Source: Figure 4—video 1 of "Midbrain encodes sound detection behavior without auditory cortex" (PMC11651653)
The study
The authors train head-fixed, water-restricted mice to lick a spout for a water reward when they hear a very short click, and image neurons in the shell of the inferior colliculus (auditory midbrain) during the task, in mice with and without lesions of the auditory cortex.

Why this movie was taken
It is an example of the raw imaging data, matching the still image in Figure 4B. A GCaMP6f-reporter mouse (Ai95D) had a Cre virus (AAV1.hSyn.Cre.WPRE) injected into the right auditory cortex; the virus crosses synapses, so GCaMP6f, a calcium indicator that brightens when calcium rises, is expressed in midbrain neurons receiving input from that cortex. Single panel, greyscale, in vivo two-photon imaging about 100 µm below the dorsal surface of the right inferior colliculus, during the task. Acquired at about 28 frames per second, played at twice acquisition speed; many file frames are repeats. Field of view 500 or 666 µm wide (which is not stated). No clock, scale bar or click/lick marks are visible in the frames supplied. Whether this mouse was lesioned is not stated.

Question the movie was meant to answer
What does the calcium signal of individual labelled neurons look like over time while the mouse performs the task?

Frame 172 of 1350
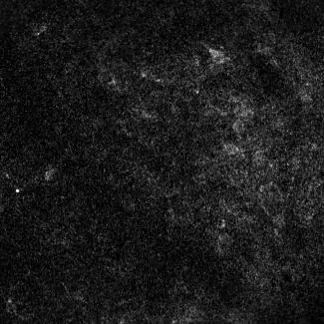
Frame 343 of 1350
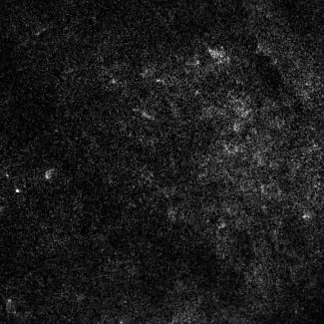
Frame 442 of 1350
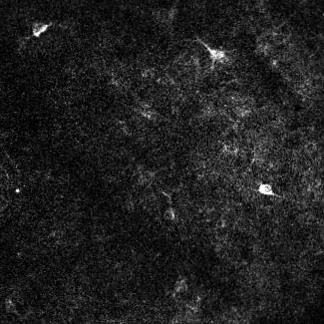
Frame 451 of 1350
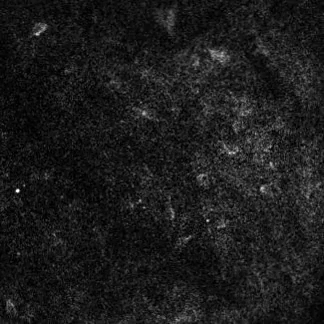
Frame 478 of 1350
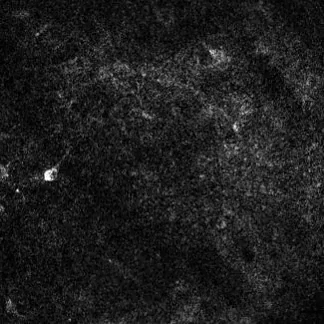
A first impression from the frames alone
The lone neuron's strong flares coincide with dimming of the bright reference spot. Seen: the compact bright spot, which should not follow calcium if it is inert, is clearly weaker at 116, 478 and 1117, three of the lone neuron's strong flares, and a structure at the nearby field edge brightens at 478 and 1117. The spot is stronger at 154, 451, 462 and 770, when this cell is weak. At 501 and 1194 the cell is bright with the spot less reduced, so the coupling is not strict. Inference: the brain may move in depth at the moments this neuron fires, so the neuron could be related to licking or body movement, or focus could add to its flare. Either reading affects the apparent alternation with the plateau neuron.

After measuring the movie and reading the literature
Spot dimming does not track the neuron's flares
A bright speck near an active midbrain neuron was dim in three frames picked by eye, but it was clearly dim in only 3 of the neuron's 15 activity peaks, and four episodes that look like depth shifts of the tissue all fall when this neuron is quiet.

First, what cannot be tested: the movie has no depth stack, second dye, lick record or companion movie, so true depth and any link to licking stay unknown.

The question was whether one neuron in the auditory midbrain flares when the brain moves in depth, with a nearby bright speck as marker. The frames chosen by eye are mostly described correctly: the speck is dim at 115, 478 and 1117 (14th, 1st, 4th percentile) and bright at 451, 463 and 772. Over all 450 decoded frames the relation is weak: r -0.12, p 0.08, and -0.05 without two episodes. The speck is clearly dim in 3 of 15 peaks of the neuron. It dims as strongly at 49, 571 and 1054, with the neuron silent. Against this, the 38 brightest frames of the neuron do have a dimmer speck (z -0.40, p 0.014). The edge cell tends to be active with the neuron (r 0.55).

Does the tissue move in depth? Probably, in four episodes. The same 24 small structures brighten and 26 dim in all four, and the episodes resemble each other more than any of 2000 random sets (0.37 against a maximum of 0.335). I infer a focal shift; neuropil activity is a less likely rival. The lone neuron is at its floor in 4 of 4.

Its flares do not carry that pattern (r -0.29 to 0.11), nor any common image change of their own (0.009, within the null). They rise several-fold, decay more slowly, keep the cell's pattern and light its dendrite, as calcium signals do.

Some results point the other way. Outside the episodes the depth index is lower when the neuron is bright (r -0.35), and it falls a little at rises (mean -0.45 SD, p 0.046). Much of that fall is the rise at 478, counted twice because two peaks share it; without it the mean is -0.14. At 478 the speck and index both drop, directly after an episode, so focus may have been returning there. One event cannot decide it.

The speck is a poor depth gauge, brightening in two episodes and dimming in two. The neuron's alternation with the plateau neuron survives removing the episodes (r -0.50).

The paper already screens for depth and lick-related motion, though none of its viewed imaging figures plots depth. Opposite brightness changes from axial motion are known (PMC7318612). 

Conclusion: the claimed coupling is mainly a product of the frames selected, and the depth shifts are a known kind of imaging artefact.

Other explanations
1. Depth movement at flares in general causes or adds materially to them (about 8%). For: the index and high-neuron-frame results above. Against: 3 of 15 clear spot dips, no shared image change across flares, and a several-fold rise beside nearly unchanged neighbours.
1b. A depth change at the single 478 rise adding to that flare (about 30%). For: index -2.48, spot -1.72. It directly follows an excursion, so it may be the return to the usual plane. Against: one event.
2. Settling after an excursion explains the 478-484 and 1054-1111 spot dips (about 40%; compatible with the best explanation). For: troughs at 49, 484 and 1054-1111 lie late in or after excursions. Against: the 571 and 1255 troughs follow none.
3. The spot is calcium-sensitive (about 5%). No measured cell exceeds |r| 0.20 with it; identity unknown.
4. Display rescaling or clipping (about 3%). Global brightness vs spot r 0.06, vs neuron -0.05; a median of 1 spot pixel is at or above 250.
5. The neuron's quietness in excursions is wholly loss of focus (about 20%). Its patch peak is 75 there against 93 when quiet elsewhere, so some loss is likely, but it is also at 23 or below in 36% of all frames.
6. The four excursions are neuropil or puncta activity, not depth (about 15%). For: one structure at (166,18) is brighter then (22.9 vs 7.0) and other cells differ too. Against: as many puncta dim as brighten.

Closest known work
PMC7318612 (opened), nearest: axial shifts in awake-mouse two-photon imaging, one ROI dimming while another brightens during running; licking is named as a cause of movement. Same: opposite-sign changes across small structures. Differs: cortical synapses, with an anatomical channel and reference volume. Left as new: nothing beyond one more field (inferior colliculus shell) with probable shifts in 4 episodes.
PMC6769006 (opened): awake inferior colliculus shell imaging, neurons modulated by locomotion, lateral motion corrected; in the passages read, no depth test against a fixed marker.
PMC11651653 (source, opened): z-motion and lick-motion screening.
PMC9518861 (abstract only): second, activity-independent channel to remove motion artefacts. PMC9088923 (abstract only): motion registration in behaving mice.

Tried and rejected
PCA of masked frames mixed cell and neuropil activity with depth. A first depth index (r about -0.5 with the neuron) used frames 130-340 as reference, the neuron's active period, so it was biased; it was replaced by separate references and cross-validation. The spot as depth gauge: brighter in 2 of 4 excursions (+0.82, +1.24), dimmer in 2 of 4 (-0.45, -0.57), r 0.02 with the index outside excursions. The rise test of a check (mean -0.99, p 0.014) was misaligned in 3 of 10 rises; rerun with measured rise times in a check. The flare null in a check returned nan and the excursion null in a check had 60 draws; both were rerun in a check.

